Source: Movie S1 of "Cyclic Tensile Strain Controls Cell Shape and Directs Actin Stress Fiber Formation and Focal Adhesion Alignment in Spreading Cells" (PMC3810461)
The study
The authors seed NIH3T3 mouse fibroblasts on fibronectin-coated elastic silicone (PDMS) membranes, stretch the membrane cyclically along one axis, and follow the cells by live imaging, comparing stretch frequencies, unstretched controls and drug treatments.

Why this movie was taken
It is the basic phase contrast record of freshly seeded cells under stretch. According to the text, the membrane is stretched at 3 Hz with 8% amplitude, starting when the cells are seeded; no drug is mentioned for this movie. There is no fluorescent marker and a single panel. A few cells were seeded the night before as reference cells for autofocus, so some cells may already be attached at the start. Images were taken every 60 or 120 s (which one is not stated for this movie) over about 180 min; the printed clock runs from 0 to 170 min. The file has no descriptive caption; the stretch direction in the image and the scale are not given.

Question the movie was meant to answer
How do the area, shape and orientation of freshly seeded cells change over time while the membrane is cyclically stretched?

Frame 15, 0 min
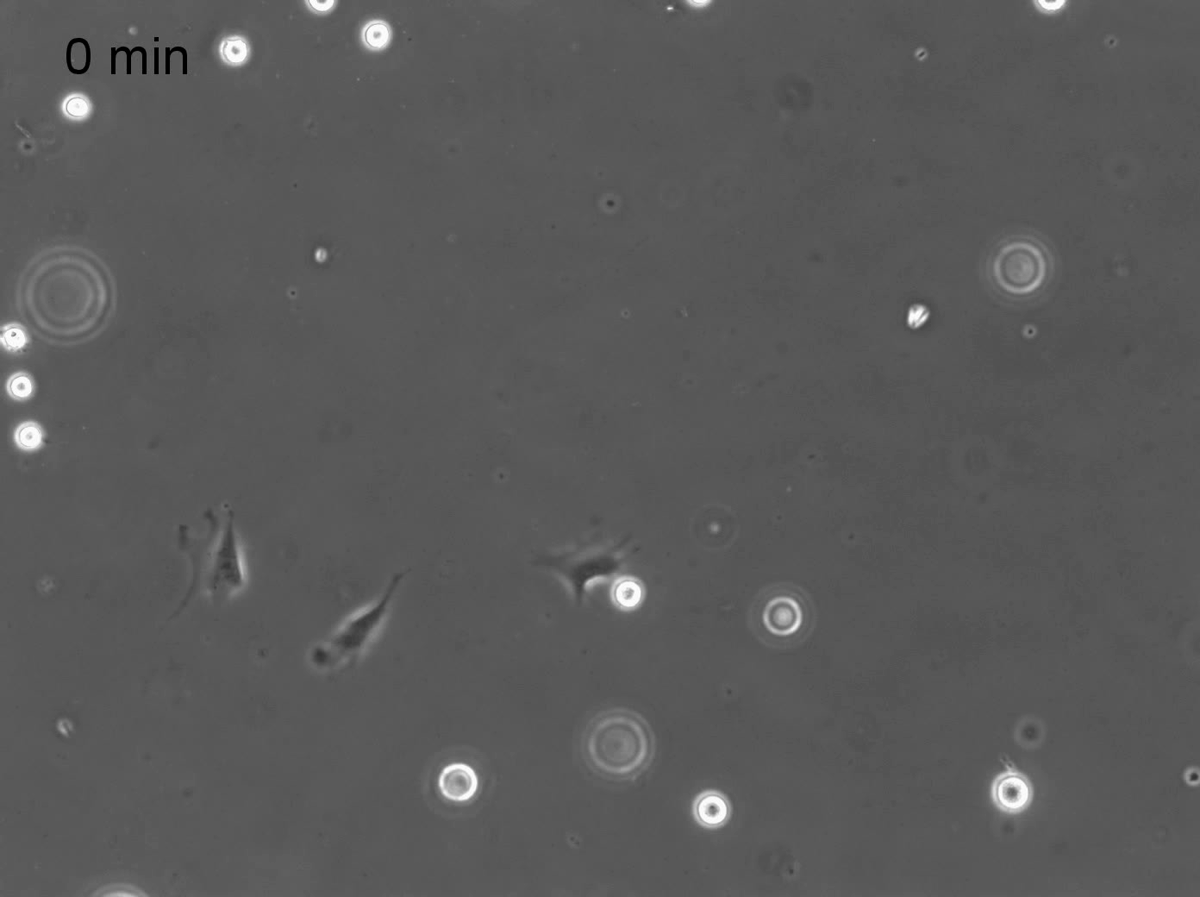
Fibroblasts arriving from suspension must build their grip on the membrane from nothing. In fibroblasts generally, integrins bind fibronectin, actin polymerization pushes the cell edge outward, and the new contacts mature into focal adhesions as myosin II pulls on them through actin bundles. Because these adhesions couple the cytoskeleton to the silicone, each stretch cycle (3 Hz, 8%) should load them directly. Attached fibroblasts in other work usually turn almost perpendicular to the stretch axis [PMC3241701]. The film's title card names the x axis as the stretch axis and the cells as untreated, so alignment can be judged as bodies lying across or along that axis.

At this moment nearly all the cells are unspread spheres, rounded by cortical tension and thick enough to refract strongly in phase contrast. Several appear only as defocused rings, so they are probably still sinking toward the membrane and cannot yet feel its stretch. One sphere at the lower right carries a small tuft at its margin, possibly early protrusions, though stuck debris would look similar. Three cells are already flat and dark with tapered or branched extensions, most likely the reference cells seeded the night before. One stands across the stretch axis, the spindle-shaped one lies at about 40° to it and the central one lies roughly along it, so they share no alignment at the start. One newcomer rests against the central one.

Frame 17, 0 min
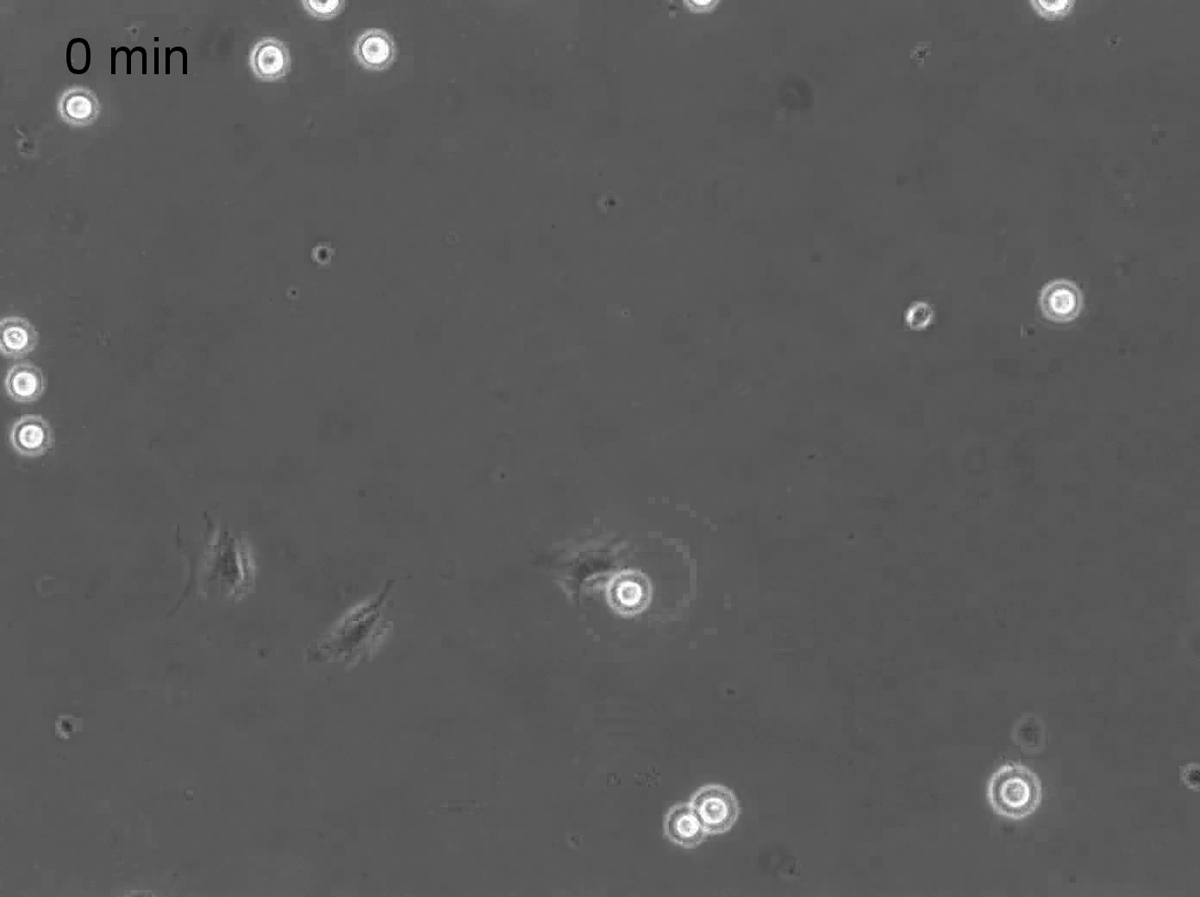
The suspended fibroblasts are still sorting into those that have reached the membrane and those that have not, and no newcomer has begun to spread. The defocused cells have left their earlier positions. One sharp sphere now lies near where the right-hand one floated, so that cell has probably settled, and another has joined the lower middle sphere as a touching pair. The rest may have been carried out of view by fluid motion. Two spheres near the top shifted by different amounts while most others barely moved, suggesting that those two are not firmly held. In general, the first integrin–fibronectin bonds are few and weak, so such cells would transmit little of the membrane's strain to their cytoskeleton.

The reference cells keep their positions and rough orientations; their streaky look comes with a focus shift, so it cannot be read as stress fibres or retraction. The tuft on the lower right sphere is still faintly present at the same site, blurred by the same focus shift, so its nature stays open.

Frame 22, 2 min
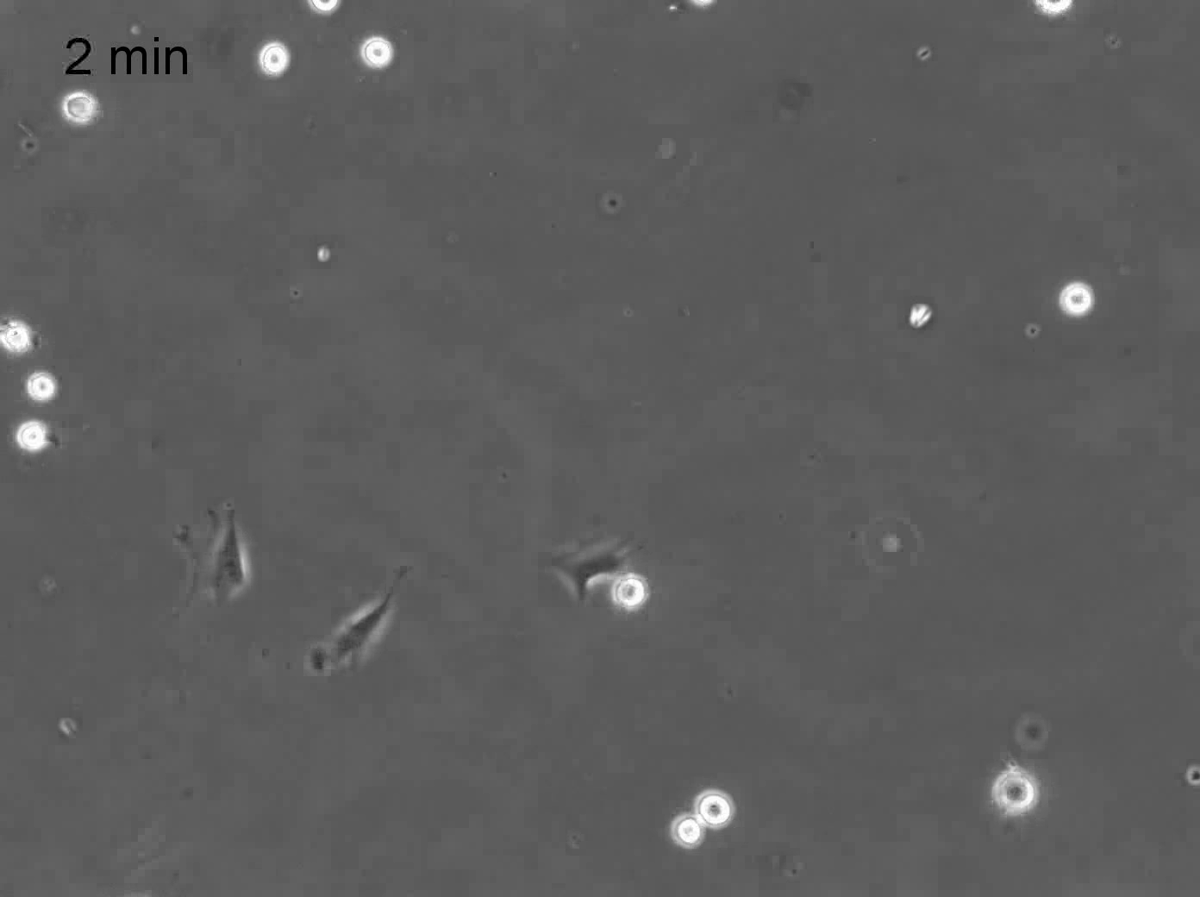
The newcomers are dividing into cells that have gripped the fibronectin and cells still held loosely. The middle sphere of the left-hand trio and the isolated sphere at the right crept sideways while nearby specks stayed put, so these cells probably have too few integrin bonds to resist fluid motion. The other two in the trio held position, and each now shows a small dark projection at its margin. The large lower-right sphere has a ragged fringe. These are probably the first actin-driven protrusions or membrane blebs probing the membrane. The focal plane is now closer to the substrate, which reveals such edges, so their onset cannot be dated. The tuft on the lower-right sphere has the same site and form as at 0 min, which suits attached debris better than a working protrusion.

No newcomer has clearly spread. A new defocused ring suggests another cell is still sinking. The reference cells keep their differing orientations, so two minutes have produced no visible realignment.

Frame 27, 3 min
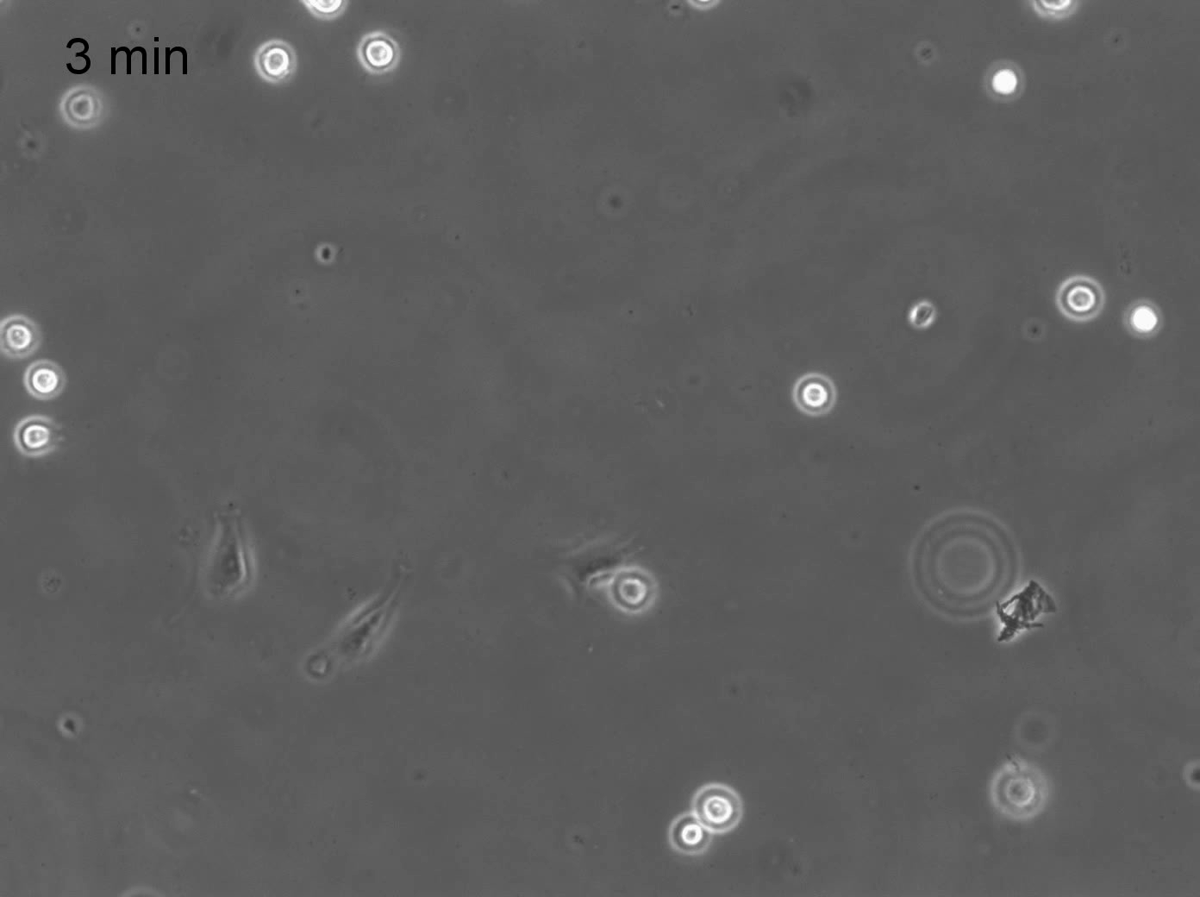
Fibroblasts are still being delivered from the suspension while some earlier arrivals begin to change on the fibronectin. Three newcomers have appeared on the right side. Two have solid bright centres unlike the ringed centres of most earlier arrivals, so they probably sit higher, and a broad set of defocused rings suggests another cell well above the membrane. The faint ring of the previous note disappeared without a sharp sphere taking its place, so that cell was probably swept away rather than settling there.

The sphere touching the reference cell has lost much of its brightness, even when compared at similar focus. It is possibly thinning as integrin bonds and actin protrusion begin to overcome cortical tension. The upper-left and lower-right spheres also look duller than their neighbours, and the latter keeps its marginal tuft. The middle cell of the left trio crept again, so it remains weakly held, whereas the isolated right sphere stayed put. The reference cells show no reorientation.

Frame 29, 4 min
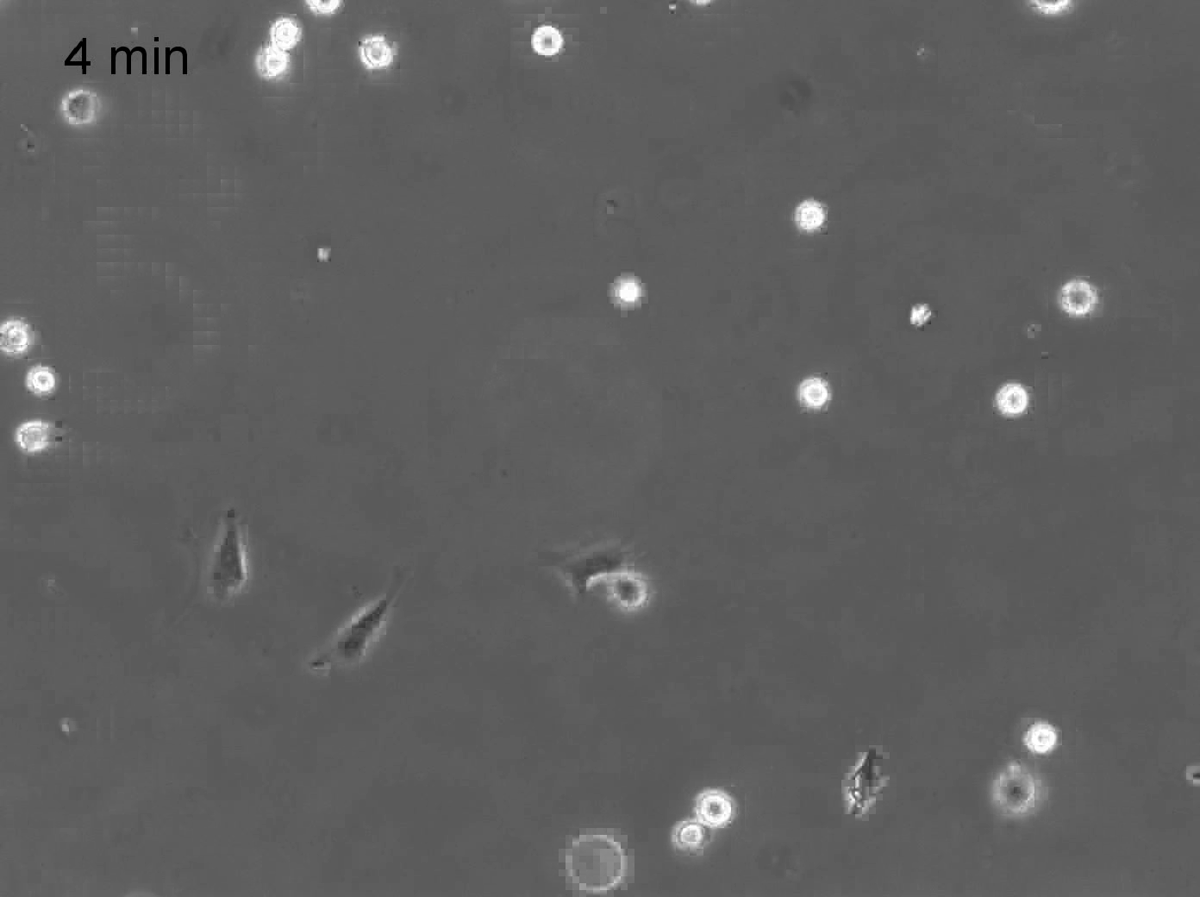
The fibroblasts are splitting further into early adherers that flatten and late arrivals that barely hold. The sphere against the reference cell, the upper-left sphere and the large lower-right sphere now have dark centres, while most spheres in the same focal plane stay bright. This supports the thinning suggested earlier: these cells have probably formed enough integrin–fibronectin bonds for actin protrusion to begin overcoming cortical tension. Their outlines have hardly widened, so they are at most starting to spread. Several other early arrivals look more irregular at the margin, but sharper focus near the membrane may contribute.

Delivery continues: several sharp spheres are new, one touching an upper-left cell. Another has come down beside the large lower-right cell, over a faint ring that has not moved since the start; that ring is a static out-of-focus mark, so this cell is a fresh arrival. The two solid-centred newcomers have left their positions, showing that they had not attached firmly. The middle cell of the left trio no longer creeps relative to its neighbours, perhaps gaining grip. The reference cells keep their orientations.

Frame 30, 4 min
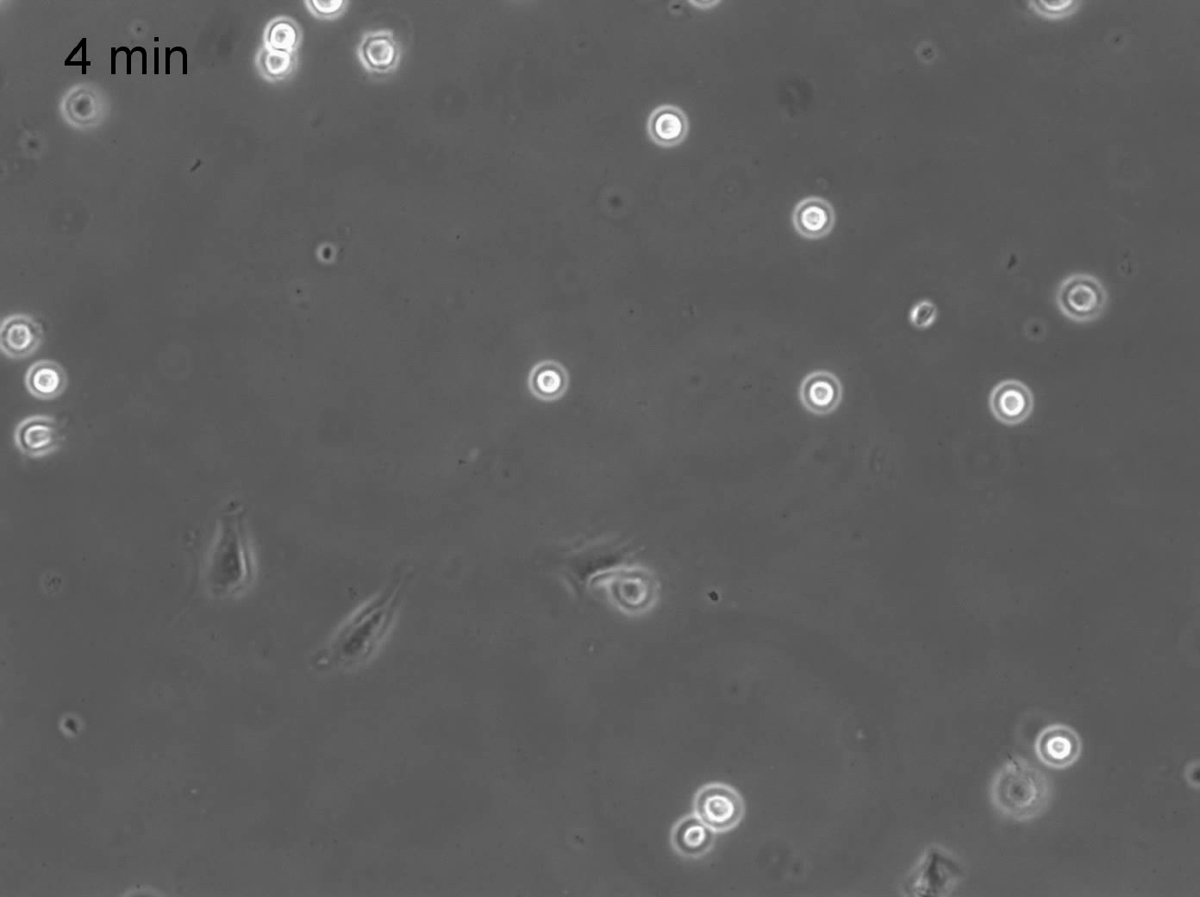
The early adherers keep flattening while more loosely held cells are still being moved over the fibronectin. The focal plane has changed, putting rings around the round cells, yet the large lower-right cell, the upper-left cell and the one against the reference cell remain much duller than their neighbours. Dimness that survives a focus change supports real thinning. The lower-right cell now looks grainy and broad, as if actin protrusion is spreading it, though the focus change prevents a reliable area comparison.

Two spheres in the upper middle field are gone and two others lie elsewhere; these may be the same cells displaced or new arrivals, but either way the originals had not anchored. The sphere beside the large lower-right cell slid further than its surroundings, so its settling did not mean firm attachment. The lowest cell of the left trio keeps its ragged margin, probably early protrusions or blebs. The reference cells show no clear turning, so there is still no visible orientation response.

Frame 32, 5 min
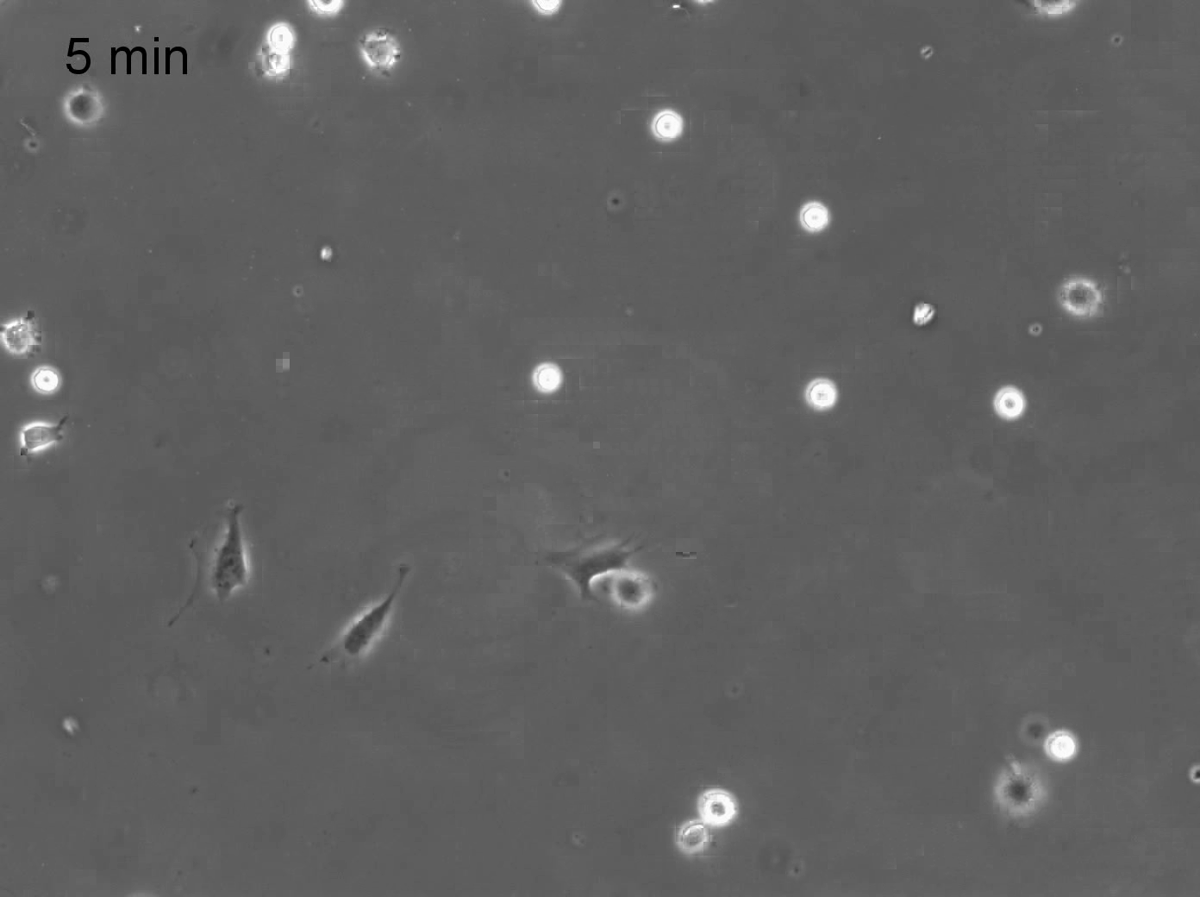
The first newcomers are losing their spherical shape as adhesion and actin protrusion begin to overcome cortical tension. The lowest cell of the left trio is now angular, with a dull interior and dark pointed projections at its corners, so it is probably anchored at a few sites and pulled taut between them. The trio's top cell has several short spikes, while the middle one stays round and bright. Since these neighbours share the same membrane and stretch, cell-to-cell differences in contact time or adhesive state probably set the pace.

Ragged or dull margins also mark the lower cell of the upper-left pair, its neighbour, and the far-right cell. Focus nearer the membrane sharpens these edges, so their onset remains uncertain. The large lower-right cell keeps its dark centre and diffuse fringe, consistent with thinning.

Most bright spheres barely moved, including the one beside that cell, though staying put does not prove firm attachment. The reference cells have not reoriented.

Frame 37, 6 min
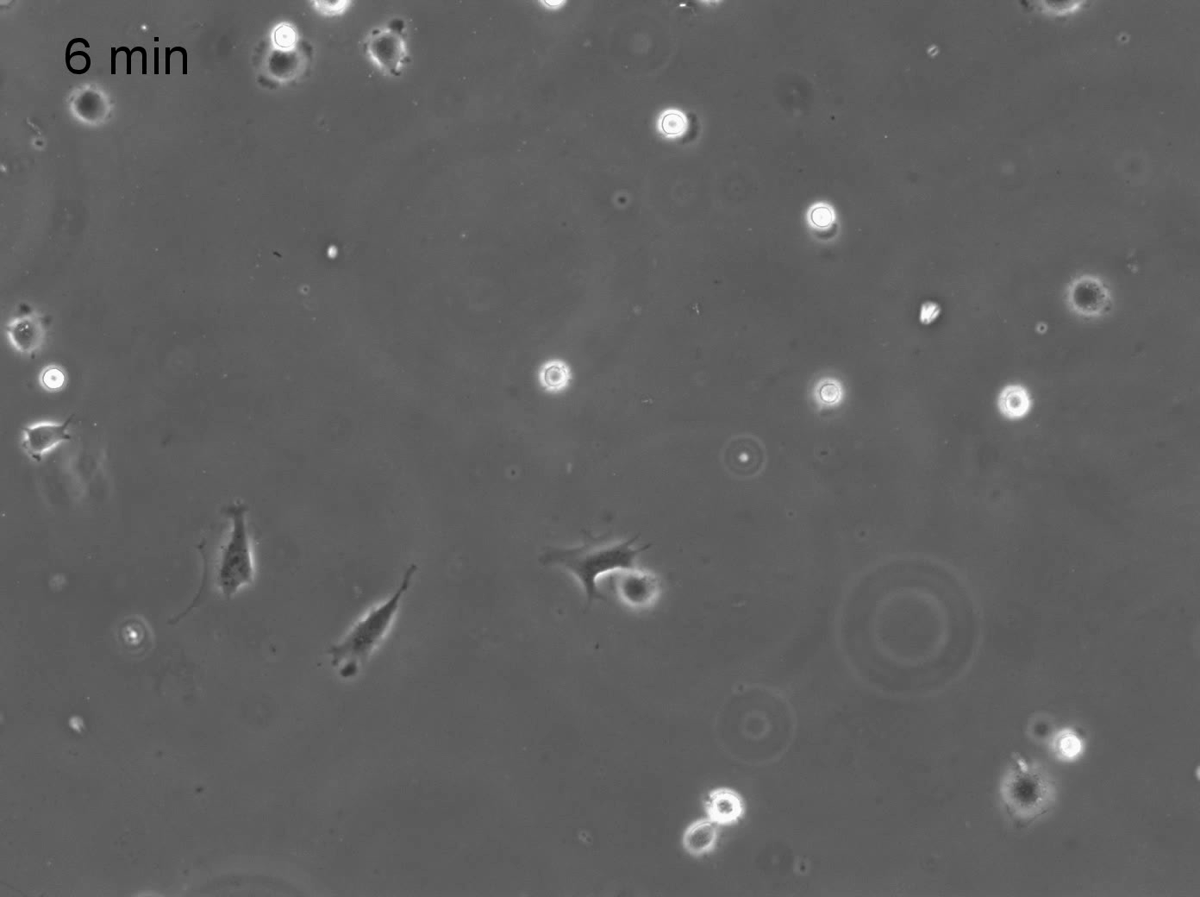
More newcomers are moving from rounded contact to active spreading as actin protrusion or blebbing pushes their edges over the fibronectin. The lower cell of the upper-left pair has a dark centre and lobes at its rim, its neighbour has dark knobs on a now irregular body, and the trio's top cell has blunt lobes where it had spikes. The far-right cell's centre has also darkened, so it is probably thinning. Two upper-middle spheres each show a dark crescent on one side, possibly a first lamellipodium or bleb. The crescents point different ways, so they give no sign of a common stretch-guided direction. Sharper focus at the substrate helps reveal these edges, so their onset is uncertain.

The lower cell of the bottom pair has become teardrop-shaped, tapering toward its partner, perhaps held there by cell–cell contact. The trio's middle cell stays round. One spindle-shaped reference cell has dark lobes at its lower end, probably protrusions, but none of the three has turned. Passing defocused rings suggest that cells are still drifting above the membrane.

